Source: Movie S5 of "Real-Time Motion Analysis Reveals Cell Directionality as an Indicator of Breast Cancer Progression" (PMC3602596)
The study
The authors film sheets of human breast cell lines of the MCF10A series, which share a genetic background but differ in malignancy (M1 to M4), next to open space. They measure cell motion with conventional assays and particle image velocimetry, without added factors and with epidermal growth factor (EGF) or lysophosphatidic acid (LPA).

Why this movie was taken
It shows M4 cells (MCF10CA1a, invasive and lung colony forming) under uniform stimulation with 1 µM LPA; the frame label reads "M4 + LPA". Cells were grown overnight in an insert on collagen IV coated glass, the insert was removed to leave open space beside the sheet, and after serum starvation they were filmed in 0.1% horse serum plus LPA. There is a single panel, phase contrast, 10× objective, with no fluorescent marker. At the start the cell sheet is on the right and the open space on the left. One image every 2 min for 12 h; no clock is printed. Scale bar 100 µm.

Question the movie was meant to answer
How do M4 cells in the sheet and at its edge move over time when LPA is present?

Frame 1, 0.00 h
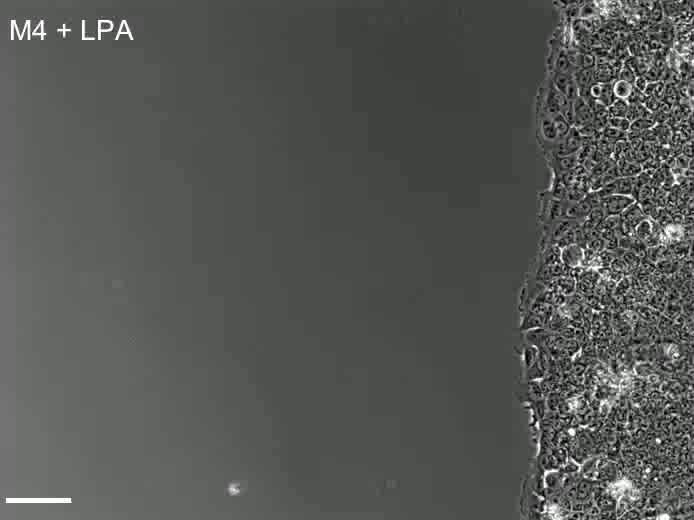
These M4 cells, an invasive derivative of the MCF10A breast epithelial line, form a crowded sheet that lost its confining wall when the insert was removed, leaving collagen IV free to crawl onto. In epithelia generally, edge cells respond to such freedom by pushing out actin-driven lamellipodia, gripping the matrix through integrins and pulling on followers through cadherin junctions, while myosin contractility sets how tightly the group holds together. LPA acts on G protein-coupled receptors. In other cells, Gi signalling promotes Rac-driven protrusion and G12/13 drives RhoA contractility, so LPA could speed the cells, loosen them from one another, or both. Because it is supplied uniformly, it gives no imposed direction; any outward bias must come from the free edge, from crowding behind it, or from gradients the cells make themselves.

At the start, the sheet is still compact and cohesive: small cells are tightly packed up to a gently wavy border, and no cells have left it. Border cells already spread thin, flat margins onto the matrix, modest protrusions without long leader fingers. The bright, rounded cells and clumps within the sheet are probably dividing, dying or piled on neighbours; one still image cannot distinguish these, nor reveal movement.

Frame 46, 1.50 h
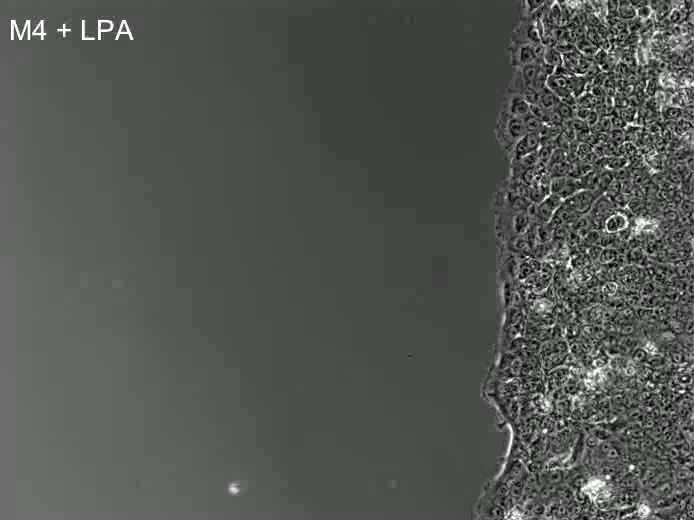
The M4 sheet is moving onto the collagen as one connected body. In 1.5 h most of its edge advances about 45–60 µm, fairly steadily, with no cell detaching. Bright clumps riding well behind the edge shift outward by roughly 35–40 µm, while a speck on the bare matrix stays put, so the followers move nearly as far as the leaders. Crawling by the inner cells, pull through junctions and relief of crowding could all contribute. Border cells become larger and flatter, as expected if the front moves slightly faster than the rear and stretches the margin.

The advance is locally uneven. One border cell pushes out a rounded lamella by 0.5 h that sharpens into a point by 0.74 h, then broadens as its neighbours catch up. Beside it the margin bows inward as a smooth, bright arc. This is probably a thick, tensed actomyosin edge strung between protruding sites, fitting LPA-driven contractility, but phase contrast cannot show myosin, and without an untreated control LPA's role remains open.

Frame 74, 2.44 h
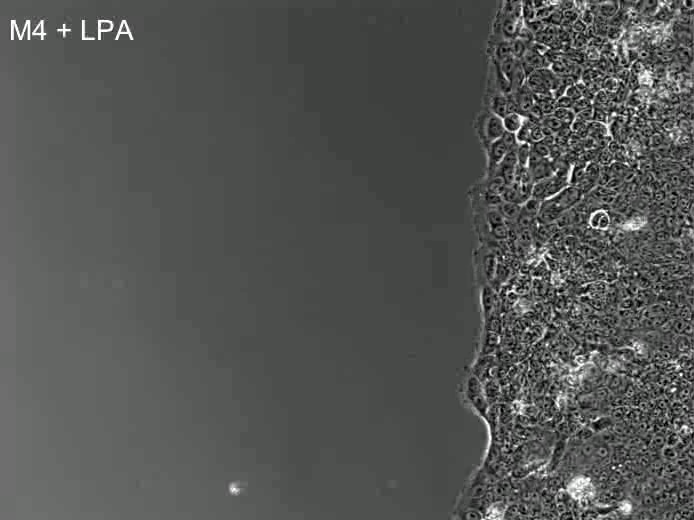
The M4 sheet keeps migrating as one body: its edge advances another 30–40 µm, close to its earlier pace, with no cell leaving. Followers still come along, but those just behind the front travel about 30 µm while deeper ones travel nearer 20–25. This velocity gradient stretches the outer rows, and fits a margin that leads while deeper cells follow through junctional pull or delayed crawling.

The protruding site and the concave arc beside it advance equally, so the arc is not simply anchored and left behind. Its cells must crawl beneath it or be drawn forward by neighbours. Small projections along the arc disappear and its margin smooths, while the leading lamella loses its point, supporting but not proving a tensed actomyosin cable that restrains local protrusion.

In one region behind the front, some cell borders become brighter and thicker, and a near-edge cell rounds up. Neighbours there are probably contracting or partly loosening contact without breaking the sheet; division could explain the rounded cell. Deeper in, a ringed cell now holds two rounded bodies split by a sharp partition. They could be paired daughters, a vacuole, or one cell inside another: MCF10A cells can engulf each other, and LPA promotes this when they are detached [PMC4091095].

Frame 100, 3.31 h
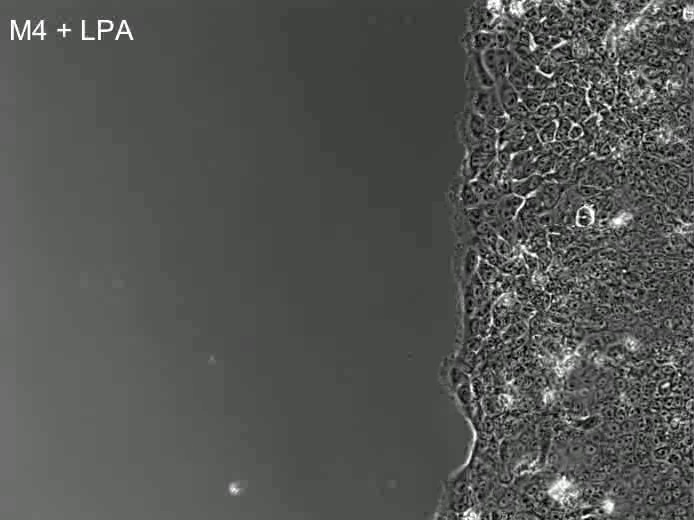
The M4 sheet keeps advancing as a connected front, gaining another 20–35 µm at about its earlier pace, with no cell escaping. Followers beneath the clumps are carried about 10–25 µm, most of them less than the margin, so the outer rows continue to stretch.

Bright cell borders, earlier concentrated in one region, now also appear in rows behind previously quieter parts of the edge, mainly from 2.74 h onward. Cells there are probably being pulled apart or contracting, leaving narrow gaps or steep, raised borders, while enough adhesion remains to transmit motion. LPA-driven RhoA contractility could do this, but so could stretching alone. Farther back, a patch of cells looks broader and smoother, perhaps flattening as crowding eases.

The concave arc now advances only about 20 µm, while the protrusion beside it gains nearly 30, which strengthens the case for local restraint by a tensed margin. The near-edge rounded cell settles back among its neighbours without visible daughters, so division remains unproven.

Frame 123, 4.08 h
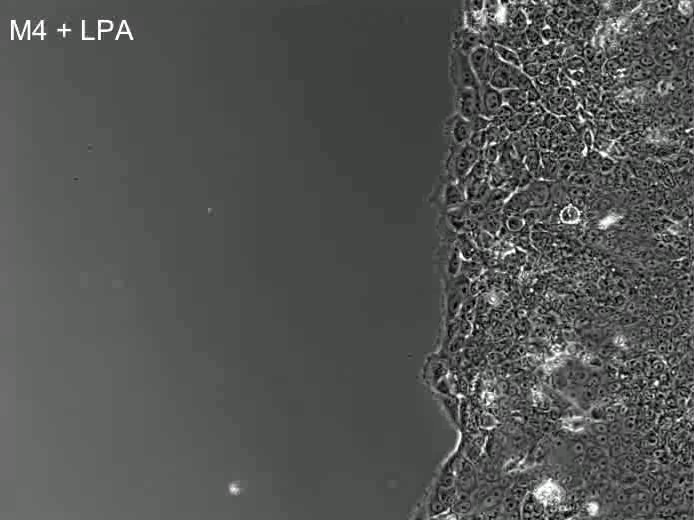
The M4 sheet continues as a cohesive body, its margin gaining about 20–30 µm at a similar pace, with no cell leaving. The bright clumps and a conspicuously ringed cell ride outward roughly 15–20 µm, so followers nearly match the slower parts of the front while outer cells continue to spread and become individually distinct.

Bright cell borders are being remodelled rather than steadily widening: a thick junction behind the front thins late in the interval, while borders elsewhere form longer chains. This favours local contraction or loosening that relaxes again, with enough adhesion preserved to carry tension, over progressive tearing.

The concave arc narrows into a sharper notch as its lower flank advances faster than its deepest point. Neighbouring cells are probably crawling in and shortening the tensed margin, though cable contraction could help. Inside the ringed cell the partition shrinks to a short bar by about 3.8 h and no daughters separate, so ordinary division looks unlikely; a changing vacuole or an engulfed cell breaking down would fit. Another cell rounds up near the arc and opens to an angular outline by 4.08 h, more like brief contraction than mitosis.

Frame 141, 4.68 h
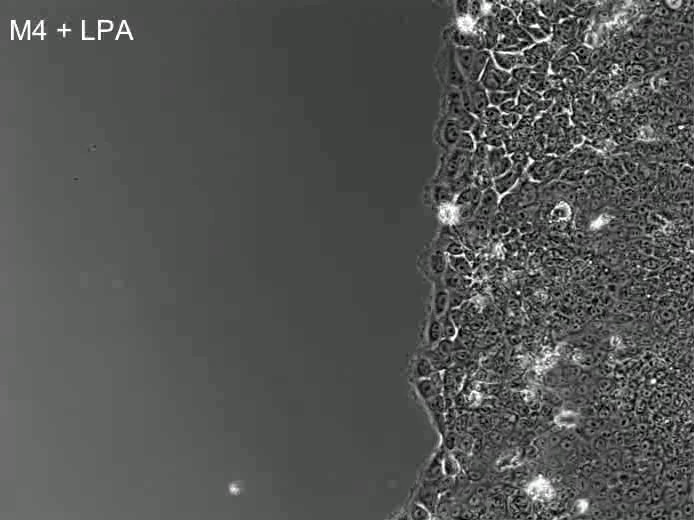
The M4 sheet keeps advancing as one body, its edge gaining about 15–27 µm in 0.6 h, while clumps and cells farther back move only 11–12 µm, so the outer rows still stretch. The concave notch now gains about 25 µm and the protrusion beside it about 16, so the tensed-margin restraint I inferred earlier was at most temporary. New bright borders open just behind the notch as it catches up, probably because its cells pull forward on those behind.

Behind the upper margin, bright borders thicken and link into a web while the front row stays flat and attached. Contraction or stretch is probably prying junctions partly open, with adhesion still transmitting motion.

At about 4.38 h a margin cell abruptly turns bright and knobbly, and stays so. Blebbing death is likely, mitotic rounding possible; the sheet advances around it. The conspicuous rounded cell still shows no daughters, making ordinary mitosis less likely.

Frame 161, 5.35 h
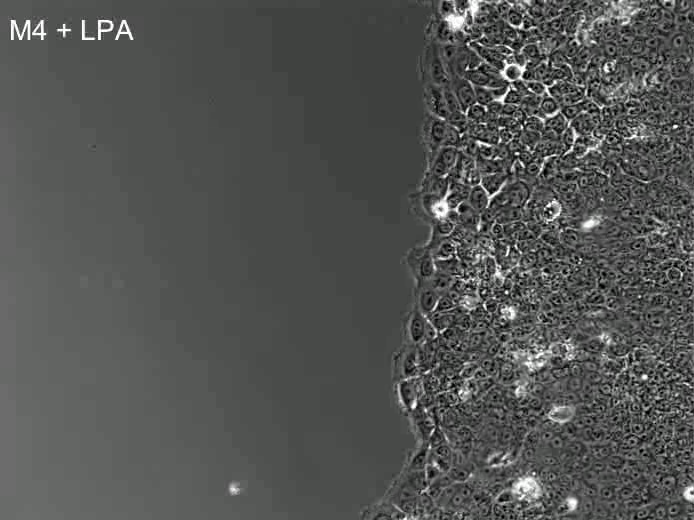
The M4 sheet keeps migrating as one attached front, gaining roughly 15–27 µm along most of its edge and more at the lower flank. Most clumps behind it move only about 8–18 µm, so the outer rows are still stretching. The old notch slightly outpaces the protrusion beside it and grows shallower, while a small concave arc forms next to the knobbly margin cell; tension at the margin is therefore probably local and transient.

Behind the upper margin, bright borders join into a chain reaching the knobbly cell by 4.91–5.01 h, then break up by 5.35 h. Junctions or steep cell edges that reseal this fast suggest pulsed contraction and recoil rather than lasting separation. By 5.35 h a cell within the web has abruptly rounded, with bright arms radiating to its neighbours, as in mitotic rounding or strong contraction with contacts retained.

The knobbly cell shrinks and lags while flat neighbours spread past it, favouring death. The older rounded cell keeps a beaded rim without daughters, perhaps also blebbing.

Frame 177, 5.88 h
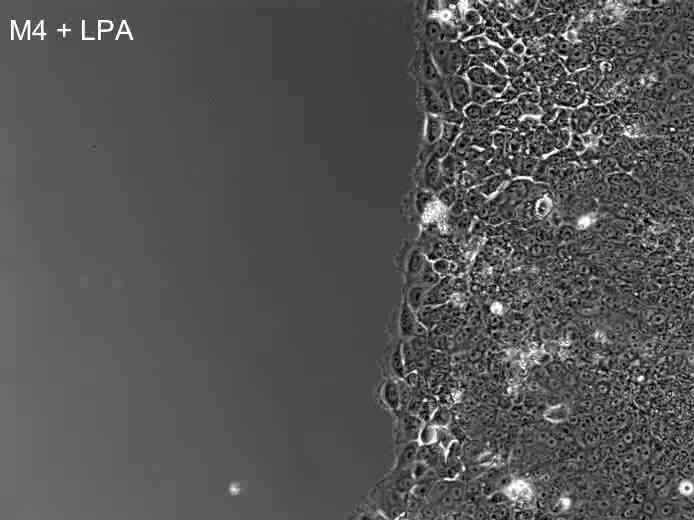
The M4 sheet keeps crawling as one attached front, gaining about 10–25 µm, most along the lower flank, while clumps farther back move about 5–14 µm. The outer rows are still being stretched, and no cell leaves.

Bright borders keep being rearranged. The rounded cell in the web is joined at about 5.45 h by a second contracted body beside it; both lose their rims by 5.6–5.7 h as the site resolves into ordinary web. The first cell does not shrink when the second appears, so contraction spreading to a neighbour fits better than division. Just inward of the knobbly cell, a long bright border appears by 5.6–5.7 h and thickens, and a new cluster opens behind the lower margin near 5.8 h. Neighbouring cells there are probably contracting or being pulled partly apart as the rows ahead advance, with the junctions that remain still carrying the load.

The knobbly margin cell, which I described as shrinking, spreads from about 5.6 h into a larger granular mass. Blebbing and fragmentation now strongly favour death, and the attached sheet still carries it outward. The older rounded cell still shows no separated daughters.

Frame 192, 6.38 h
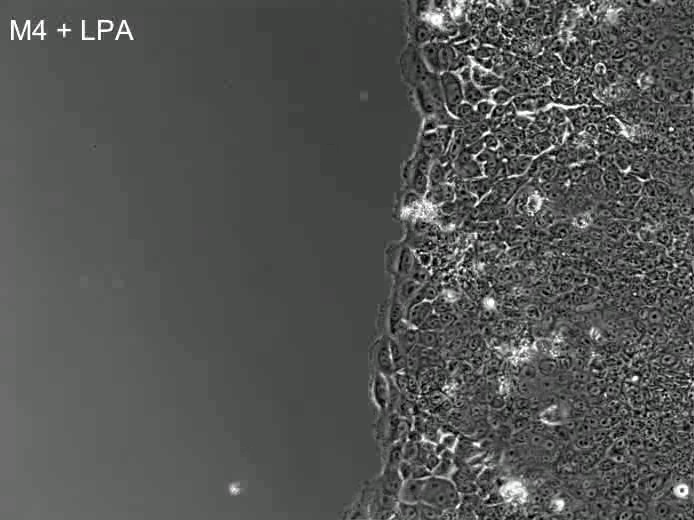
The M4 sheet keeps crawling as one attached front, gaining roughly 12–26 µm, while cells and clumps farther back move about 5–12 µm, so the outer rows keep stretching. The gain is fairly even, about 20 µm beside the dying cell and slightly more along the lower flank, but only about 5 µm at a shallow bay in the upper margin, so the front is led broadly rather than by one protrusion.

Mechanical activity behind the front comes in bursts. Near the lower margin, one cell rounds up, turns knobbly by 6.15 h and loses its brightness by 6.22 h, as a contraction pulse with blebbing would. Just behind it, two adjoining cells round up together by about 6.0 h, stay ringed to about 6.25 h, then relax into a web of bright borders; they could be daughters, but the rounding before them was not a single mitotic sphere. Another near-edge cell stays round until about 6.22 h, then loses its outline.

The long border inward of the dying cell breaks up, while a neighbouring one lengthens and a chain appears deeper in the sheet. Strain or contractility is probably spreading to followers, although junctions hold. One upper margin cell brightens, then narrows into the bay between spreading neighbours, consistent with local contraction.

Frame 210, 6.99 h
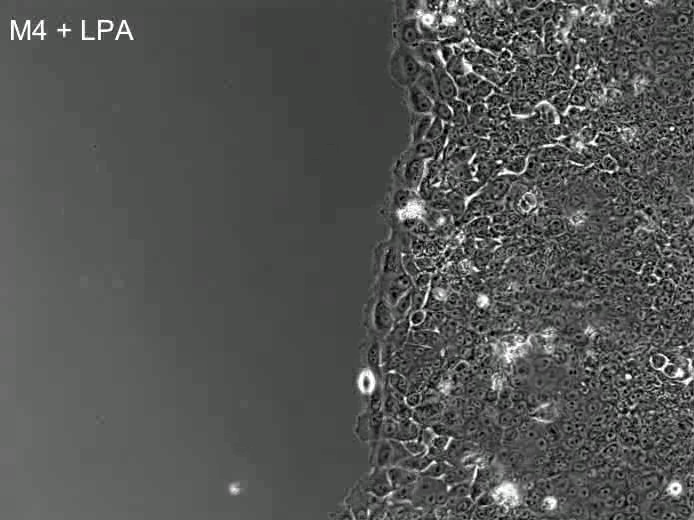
The M4 sheet keeps crawling as one attached front. Its edge gains about 12–25 µm while clumps and cells farther back move about 7–10 µm, so the outer rows are still being stretched.

One lens-shaped margin cell in the lower half has its edges lifting by 6.79 h, then rounds into a smooth, bright oval between 6.89 and 6.99 h. Mitotic rounding is the likeliest reading, since it lacks the blebs of the dying cell, but acute contraction or early death could look the same. Its flat neighbours hold the margin continuous. The dying cell becomes more compact as thin lamellae extend beyond it, so the sheet is closing over a lost edge position.

The strained region spreads down the front: between the two cells a bright border lengthens from about 6.7 h, and a small ringed cell appears at its end by 6.89 h. Deeper in the sheet, several cells abruptly gain bright outlines by 6.99 h, suggesting local contraction or loosening not confined to the edge. The upper long border bends and its chain breaks up, consistent with continued junction remodelling.

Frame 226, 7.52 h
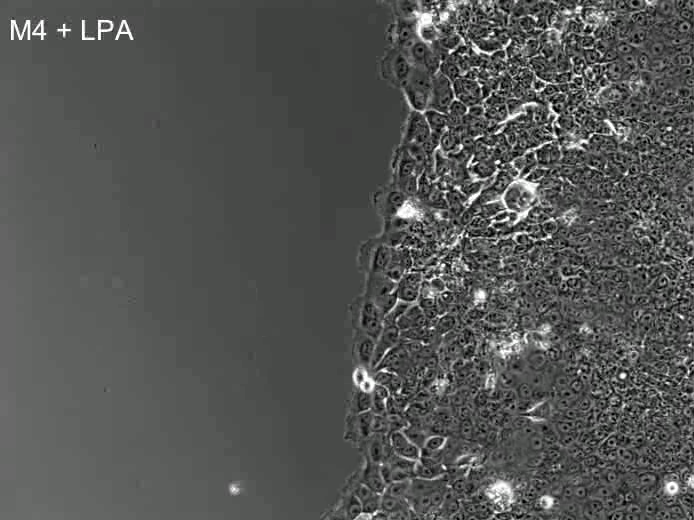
The bright oval margin cell has divided, which confirms the mitotic rounding suggested earlier: it becomes a smooth sphere by 7.09 h, pinches between 7.25 and 7.35 h, and by 7.52 h two rounded daughters sit side by side at the border. Proliferation thus continues at the migrating edge, which stays attached and gains roughly 8–22 µm. Followers travel only about 7 µm. The dying cell lags as flat lamellae widen beyond it.

Farther back, the older beaded cell now appears enclosed by, or lying on, a much larger cell, whose outline emerges by 7.15 h and becomes a thick ring with radiating arms by 7.25–7.35 h. The larger cell is probably contracting while still tethered to its neighbours. Cell engulfment or a large vacuole could explain the inner ring, so my blebbing interpretation is less secure.

The deeper bright outlines fade and the small ringed cell near the edge disappears, whereas borders behind the upper margin join into a polygonal web, so local strain or contractility keeps shifting.

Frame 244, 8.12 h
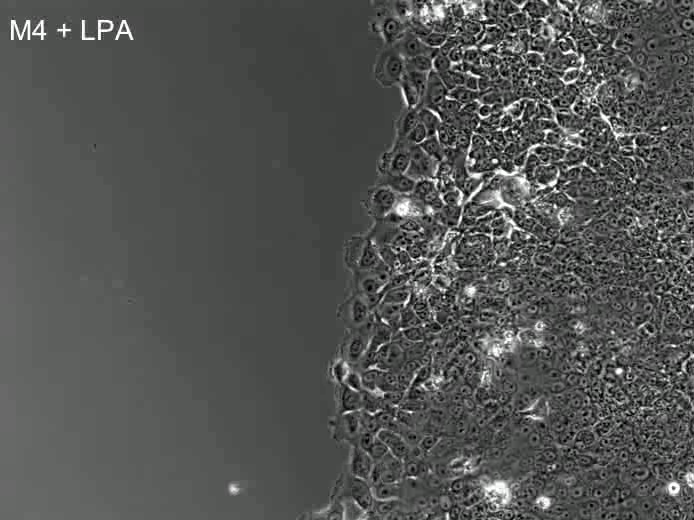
The two daughters at the border flatten quickly. They lose their bright spherical halos by 7.62 h, elongate, and by 8.12 h lie low with nuclei visible, one at the margin and one just behind it. Division therefore costs this edge position only a brief loss of spreading, and the surrounding margin gains about 20–25 µm. The upper margin gains only about 8–10 µm near a short, bright, taut-looking border, while clumps farther back move about 4–12 µm. No cell leaves.

The large ringed cell opens out from about 7.7 h into a broad, smooth body. Its arms persist, and by 8.12 h a long bright cord runs from it toward the front. It is probably relaxing or being drawn out while still tethered. The inner ring is no longer distinct, so engulfment remains unproven.

Nearer the front, a cluster of cells gains bright rims by 7.72–7.82 h, then breaks up by 8.02 h, another transient episode of contraction or loosening. Behind the upper margin, the bright web reaches deeper. A flat cell now spreads ahead of the dying one.

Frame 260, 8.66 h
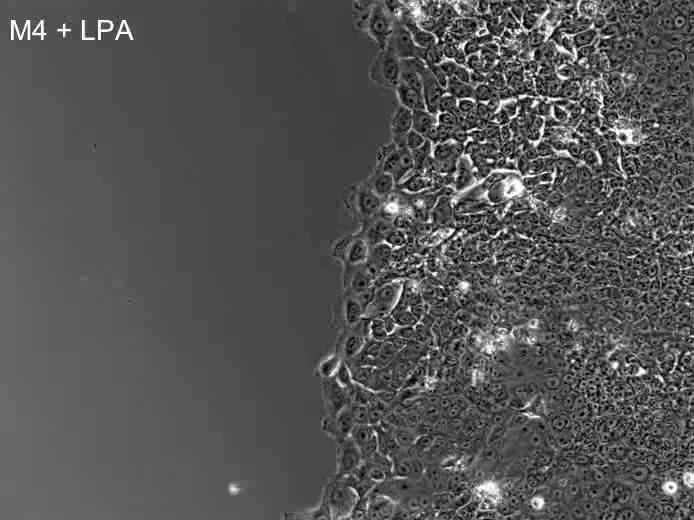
The M4 sheet keeps crawling as one attached front, gaining about 10–25 µm along most of its length, while most cells and clumps farther back move 5–13 µm, so the outer rows still stretch. The notch in the upper margin is the exception: it advances only about 5–10 µm, and its short, taut-looking border dims but does not disappear. Flat lamellae above and below move ahead of it, so local restraint persists and the bay deepens.

The large ringed cell reverses its opening. Its long cord toward the front shortens and thins from about 8.4 h, and by 8.49–8.66 h the cell gathers into a compact, bright body, keeping one stout arm forward. It probably contracted after losing part of its tether. An inner ring is visible again, so a vacuole or engulfed cell regains weight.

Other sites show similar changes: a smooth, lens-shaped cell just behind the front lifts one edge from about 8.4 h, and a long strained border deep in the sheet gives way to a bright, ringed cell by 8.66 h, perhaps through contraction or mitotic rounding. Both daughters of the margin division are bright-rimmed again, so their respreading is incomplete.

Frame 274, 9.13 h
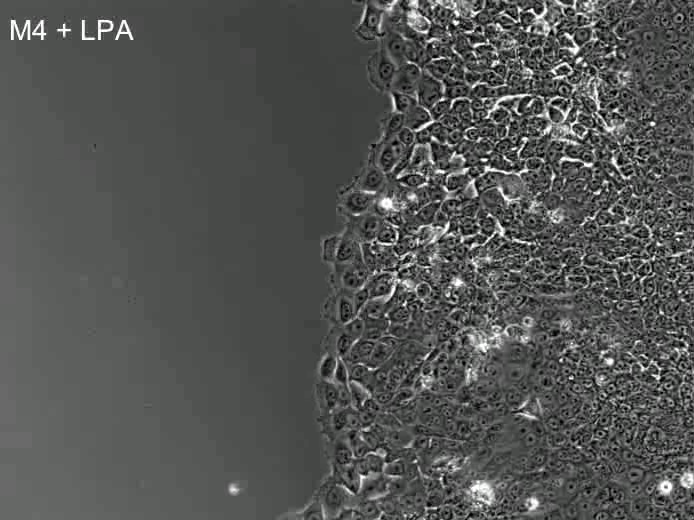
The sheet keeps crawling as one attached front, gaining about 12–20 µm through its middle, where flat lamellae broaden, but little along the uppermost margin and almost nothing at the earlier division site. Clumps farther back move about 5–10 µm, so the outer rows still stretch and no cell leaves.

The large ringed cell dims steadily rather than suddenly: its bright body shrinks through 8.86 and 8.99 h until by 9.13 h only a crescent remains beside a smooth, pale disc. Gradual relaxation and flattening fit this pace better than membrane rupture, although the disc alone cannot show that the cell is alive.

Tension elsewhere remains transient. At the top of the front, a bright, taut-looking margin extends at 8.82–8.96 h, then withdraws. Raised, angular cells appear behind the upper and lower margins by 8.89 h, and bright outlines spread deeper by 9.13 h, probably through contraction or partial loosening. As the deep ringed cell loses its halo by 8.82 h, two dark-centred bodies lie side by side there; they might be daughters, but a similar pair was outlined at the site before it brightened. The probable daughter at the margin loses its bright rim, resuming its spreading.

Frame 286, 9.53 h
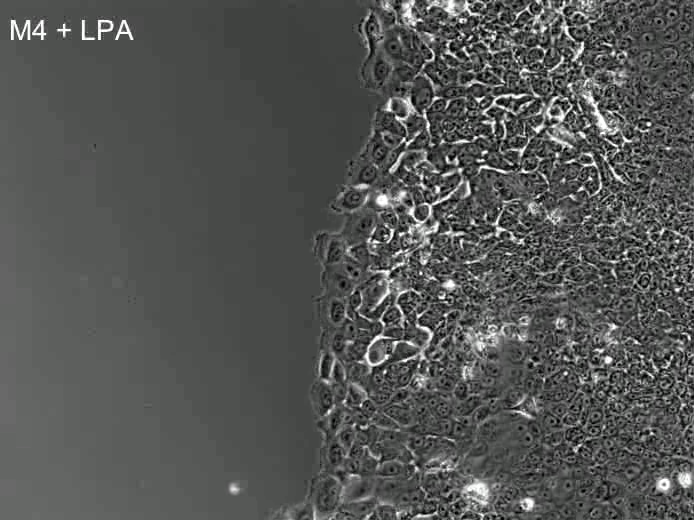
The M4 sheet keeps crawling as one attached front, gaining about 5–15 µm in 0.4 h while clumps farther back follow by about 2–10 µm, and no cell leaves.

The main change is a new burst of strain or contractility in previously quiet rows behind the lower-middle front. Bright borders begin to outline cells there around 9.33 h, and by 9.46–9.53 h they form a large-meshed web ending in one broad, ringed cell. Junctions are probably partly opening, or cell edges lifting, while the flat margin cells ahead stay joined.

Inward of the dying cell, another cell draws into a loop by 9.33 h and rounds up by 9.39 h, still tied to a raised, angular neighbour by a thick cord. This fits contraction against a retained contact, though mitotic rounding is possible.

The pale disc loses its crescent but remains traceable as a smooth, granular patch carried along with its neighbours, with no hole or debris, so flattening of an intact cell is now more likely than lysis. The topmost margin again tightens into a bright, straight edge around 9.39 h, then relaxes by 9.53 h.

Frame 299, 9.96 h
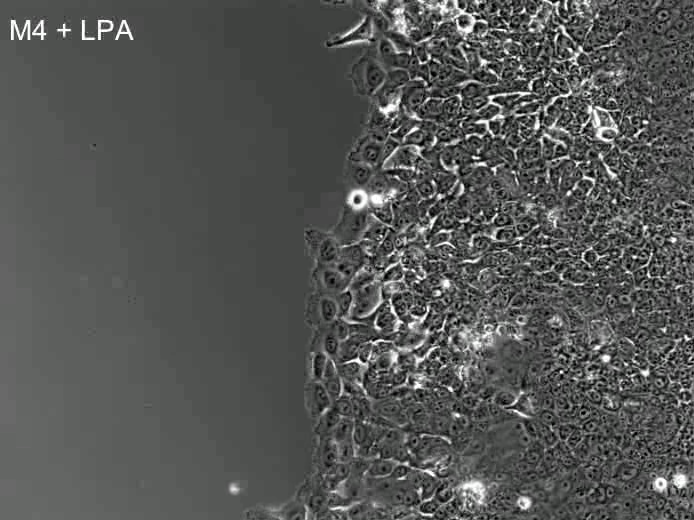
The M4 sheet keeps crawling as one attached front, gaining about 8-15 µm along most of its edge and more at the lowest protrusion, while followers move about 4-7 µm. The flat cell ahead of the dying one abruptly retracts by 9.66 h and is a smooth, bright sphere from 9.76 h onward. As in the earlier division, mitotic rounding is likeliest, but no daughters are visible yet.

At the topmost margin, where tension repeatedly came and went, a cell draws out a stiff-looking spike from 9.76 h that keeps lengthening into open space. Its broad base still appears attached, so this could be polarized protrusion under tension rather than escape.

The web behind the lower-middle front breaks up, although one broad cell nearer the edge becomes sharply outlined. The looped cell inward of the dying one collapses after 9.66 h without identifiable daughters, favouring transient contraction over mitosis. New bright borders appear deeper in the sheet, probably as strain or contractility shifts rearward.

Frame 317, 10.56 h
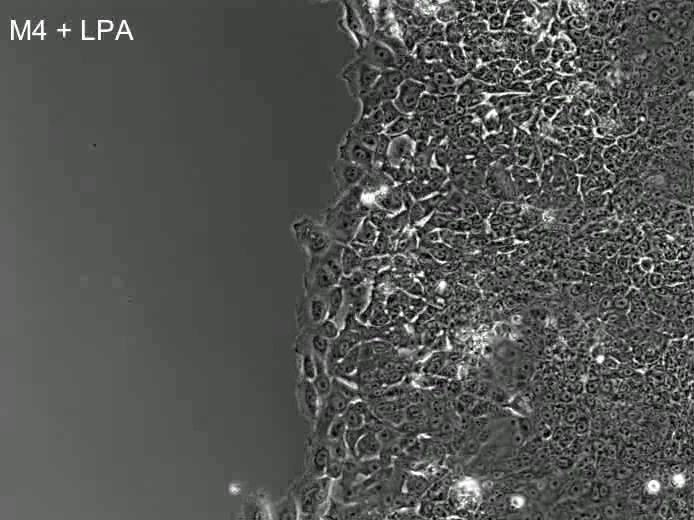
The M4 sheet keeps crawling as one attached front, gaining about 8–17 µm along most of its edge while followers move about 6–9 µm. The topmost spike does not become an escape: it swings back and shortens by 10.16 h, and its cell then lies along the margin as a bright, taut-looking edge. It probably lost its grip while rear tension and neighbour contacts held.

The spherical margin cell divides. It stays smooth until about 10.16 h, pinches into two touching spheres by 10.26–10.30 h, and both daughters, each with its own dark centre, lose their halos and flatten from about 10.36 h. They rejoin the flat margin within minutes, so again division interrupts spreading at one place only briefly. The dying remnant stays behind them, and a pointed lamella advances just below.

Farther back, the broad outlined cell narrows and loses its rim from 10.26 h, while the angular cell inward of the remnant gathers into a compact, ridged body. The bright raised cells deep in the upper web vanish by 10.36 h as a long cord brightens nearby, so contraction or strain again shifts without breaking the sheet.

